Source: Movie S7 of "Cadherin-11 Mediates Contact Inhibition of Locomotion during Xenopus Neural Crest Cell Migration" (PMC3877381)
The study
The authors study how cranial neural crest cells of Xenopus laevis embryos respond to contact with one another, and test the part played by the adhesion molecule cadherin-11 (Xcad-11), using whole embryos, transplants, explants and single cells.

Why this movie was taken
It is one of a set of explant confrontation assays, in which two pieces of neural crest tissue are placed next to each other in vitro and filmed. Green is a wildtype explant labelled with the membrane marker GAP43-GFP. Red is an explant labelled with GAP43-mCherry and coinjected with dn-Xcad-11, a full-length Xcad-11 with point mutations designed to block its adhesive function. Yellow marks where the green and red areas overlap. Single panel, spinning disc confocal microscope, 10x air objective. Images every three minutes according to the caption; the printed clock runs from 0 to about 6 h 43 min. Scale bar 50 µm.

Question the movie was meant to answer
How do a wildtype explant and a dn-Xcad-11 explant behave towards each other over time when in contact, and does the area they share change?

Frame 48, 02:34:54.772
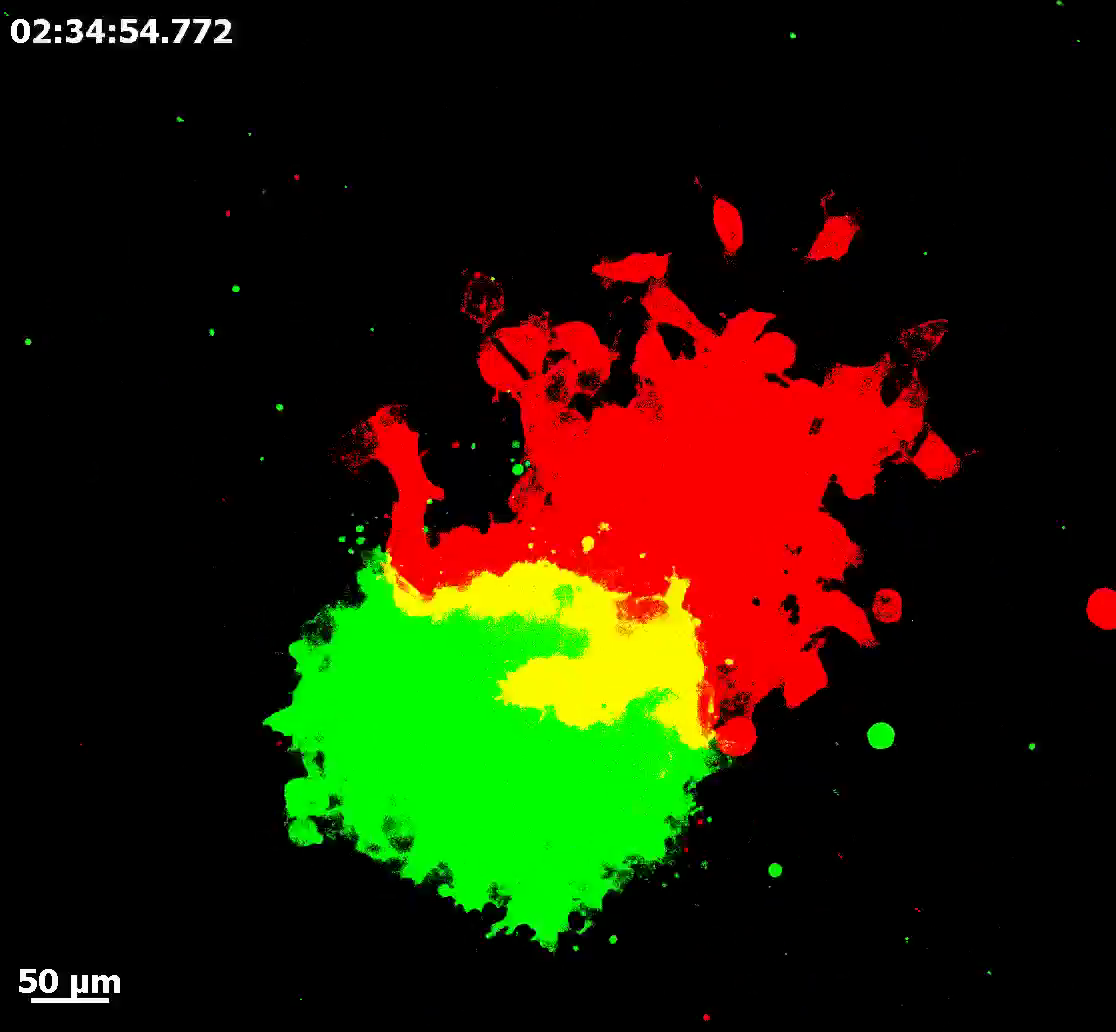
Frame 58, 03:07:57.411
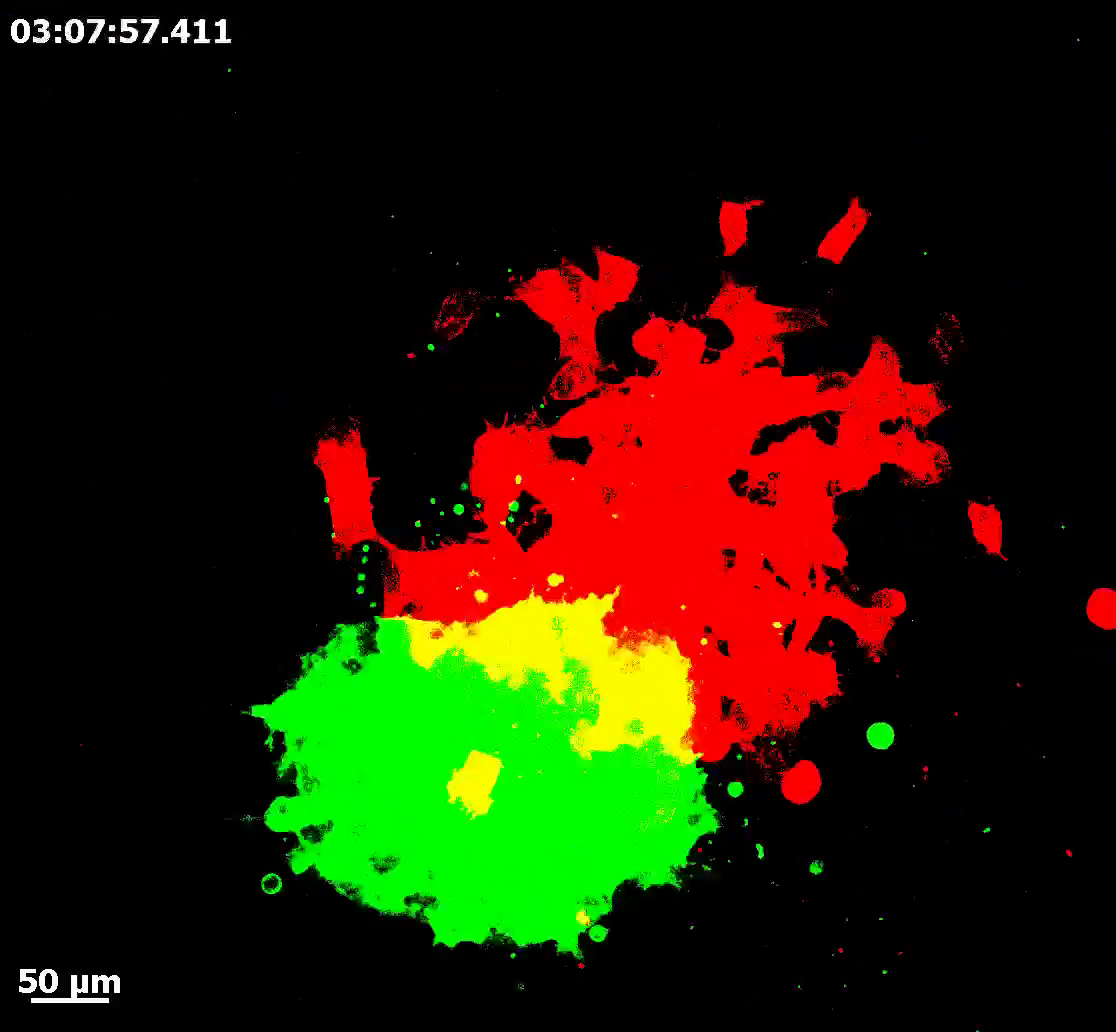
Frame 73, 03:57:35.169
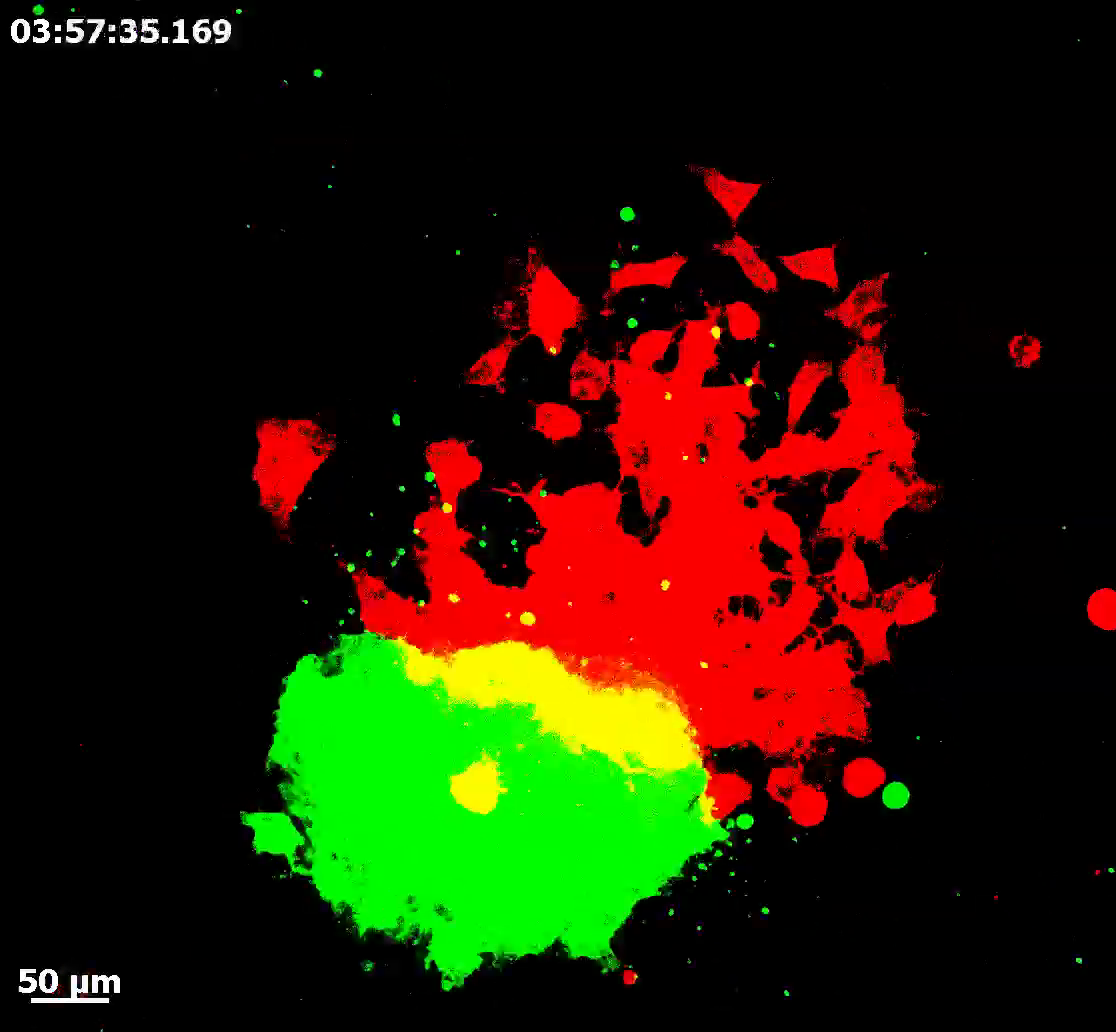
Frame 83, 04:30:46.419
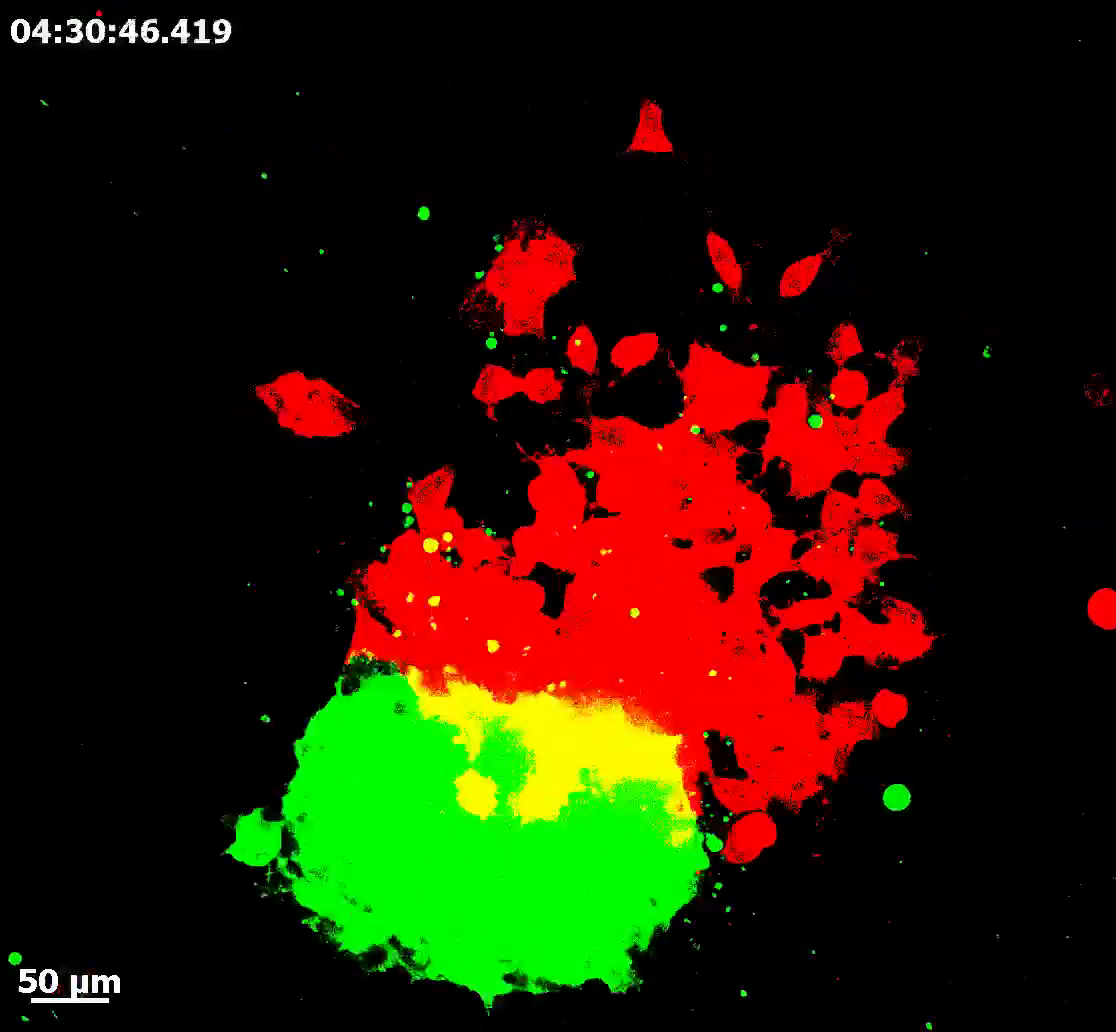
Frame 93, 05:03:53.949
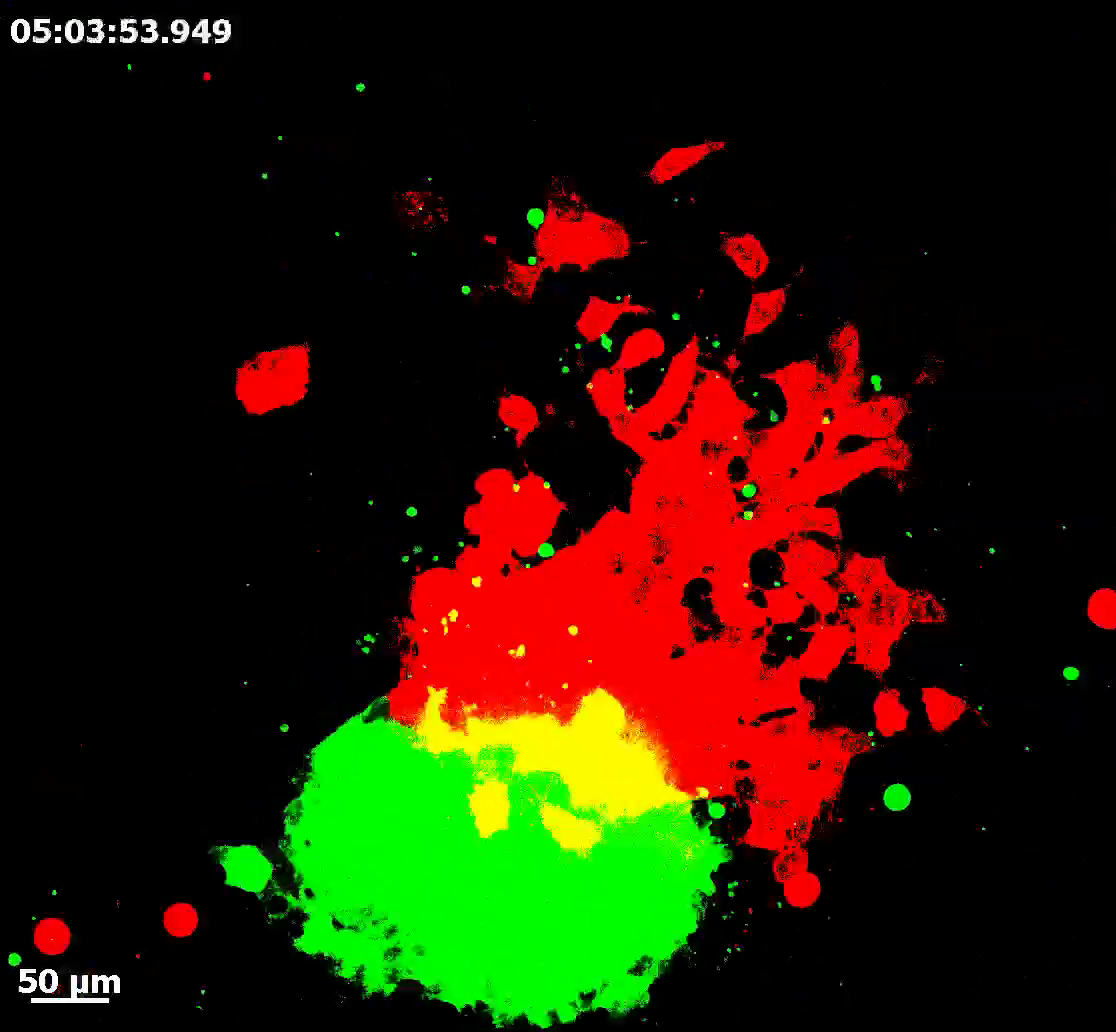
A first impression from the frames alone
The wildtype explant switches from mutual probing to sustained retreat, and the dn-Xcad-11 cells follow it. Seen: during the first two hours both groups push into each other. From about 2:10 the wildtype contact edge mostly withdraws while its opposite edge advances, mutant cells occupy the vacated ground, and the contact zone is carried well over 100 µm. Known: chase-and-run occurs between neural crest and placodes, where attraction and contact repulsion combine. Inference: blocking cadherin-11 adhesion in one partner may turn a symmetric standoff between like cells into a chase, with wildtype cells repelled and mutants not. The delay before retreat is also unexplained. Wildtype drift, general spreading or pushing remain possible.

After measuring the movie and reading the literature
Normal crest tissue moves off, altered tissue follows
In one of six films compared, a normal piece of frog neural crest moves about 140 µm while the bulk of a piece with impaired cadherin-11 follows without losing contact; the film closest in treatment shows no such retreat, so the cause is unknown.

The tests that would decide the cause (repeats, lone explants, label swap, protrusion or Rac/Rho imaging) cannot be run on the deposited movies, and the nearest available one, Movie S9, came out against the idea.

The movement itself is real, in 1 of 6 confrontations. The wildtype contact edge shifts 132-165 µm by frame 121 with the yellow zone carried along. At 4.9 h the green centroid had moved 138 µm and the main red mass 91 µm the same way. Stuck debris excludes stage drift after frame 21. Red does two things: its bulk follows, while many cells scatter from the opposite side.

The claimed switch at about 2:10 does not hold up. The green free edge and centroid accelerate near frames 18-21, about one hour in, and the red centroid near frame 45. The contact edge gives way piecemeal (20 µm at frames 26, 27 and 41 from left to right), and a stall until about frame 39 is seen only at centre-right. The explant lengthens before it shortens, which favours crawling. But the order is not clean: at the centre the contact edge passes 10-20 µm slightly before the free edge, and the red front passes 10 µm first of all, at frames 7-12. Early pushing or invasion by red therefore stays open. Movement is also about 40 degrees off the initial centroid axis.

Whether cadherin-11 matters is undecided. In S9 (dn-Xcad-11 plus morpholino) the green contact edge moves 43 µm towards red. In the wildtype pair, S5, both explants move about 50 µm together, green following red. Following with contact kept does not need the mutant. In S6 the morphant moves onto a stationary wildtype explant.

The paper scores only overlap (29.2% against 13.1%) and mentions single-cell invasion. Figure 3C incidentally shows the displacement; the index cannot detect it.

The nearest paper opened is the crest-placode chase-and-run model, PMC7012813. Free-edge protrusion of crest explants (PMC4552721) and one-sided retreat (PMC6589087) are also known. What remains new is one like-with-like pair; searches returned no such report.

My reading: biased crawling by wildtype, with the red bulk entering the gap, about 40%; explant variability about 35%; red pushing 13%; active chase 10%. Scoring displacement in the authors' 23 dn-Xcad-11 and 34 wildtype confrontations would settle it.

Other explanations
1. Explant variability or spontaneous cluster polarity, red spreading into free space. FOR: 1 of 6; S9 negative; S5 pair moves about 50 µm; direction is 40 degrees off the centroid axis. AGAINST: 2.6 times the next largest displacement at 4.9 h. About 0.35.

2. Red pushes or invades and so displaces green. FOR: red front advances first (frames 7-12), and green shortens later. AGAINST: green lengthens before it shortens; red bulk accelerates late. About 0.13.

3. Active chase, red attracted and green repelled. FOR: geometry resembles placode chase-and-run. AGAINST: many red cells disperse the other way; no attraction readout; absent in S9. About 0.1.

4. Green tows red through remaining adhesion. Concerns only how red follows, so it can coexist with the main reading. FOR: contact never breaks; bulk accelerates after green. AGAINST: early red front advance; red protrusions; a red island of about 2,000 px inside green that was not simply carried. About 0.25 as a contributor.

5. Stage drift or display artefact. Drift is excluded for frames 21-123. Saturation (72% of green, 55% of red pixels) hides protrusions and height, and yellow may be vertical overlap. About 0.02.

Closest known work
Nearest opened: PMC7012813, a model of neural crest/placode chase-and-run that describes the Theveneau 2013 experiments. Same: two clusters in contact, net movement of the pair, one following. Differs: different cell types, Sdf1 attraction. The original, PMC4910871, could not be opened. What is left as new: a single like-with-like crest pair, one partner carrying dn-Xcad-11, that translocates; cause untested.

PMC6589087 (opened): fibrosarcoma fronts, but not fibroblast fronts, are repelled by epithelial cells. Same: one-sided retreat in a confrontation. Differs: cultured lines, EphB2/ERK.

PMC4552721 (opened): migratory crest explants protrude towards free space and overlap little. Same: a likely motor. Differs: translocation of a mixed pair is not reported in the passages read.

PMC5536867 (opened): confrontation scored as overlap in the passages read.

PMC4786774 (opened): cadherin-11 promotes adhesion to fibronectin, another route by which dn-Xcad-11 might alter motility.

PMC2913244 (abstract only): N-cadherin contact inhibits protrusion and Rac1 there and promotes them at the free edge.

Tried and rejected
A first edge and debris script returned nothing and was rewritten. Tracking green dots on vacated ground gave only two tracks of at least 15 frames, too few. The red island inside green, tried as a marker of passive carriage, moved down (y 741 to 790) then stayed near y 783-793 for frames 59-83 while the green centroid moved from y 757 to 809, so it was not simply carried. Late free-edge speed was discarded because the explant leaves the frame. Protrusions could not be read in the saturated display. A uniform front-first sequence was withdrawn: the centre column and the red front contradict it at small displacements. "Exactly away from red" was withdrawn: movement is about 40 degrees off the centroid axis. Movie S11 (dn-RhoA) was not opened, as the limit was five.

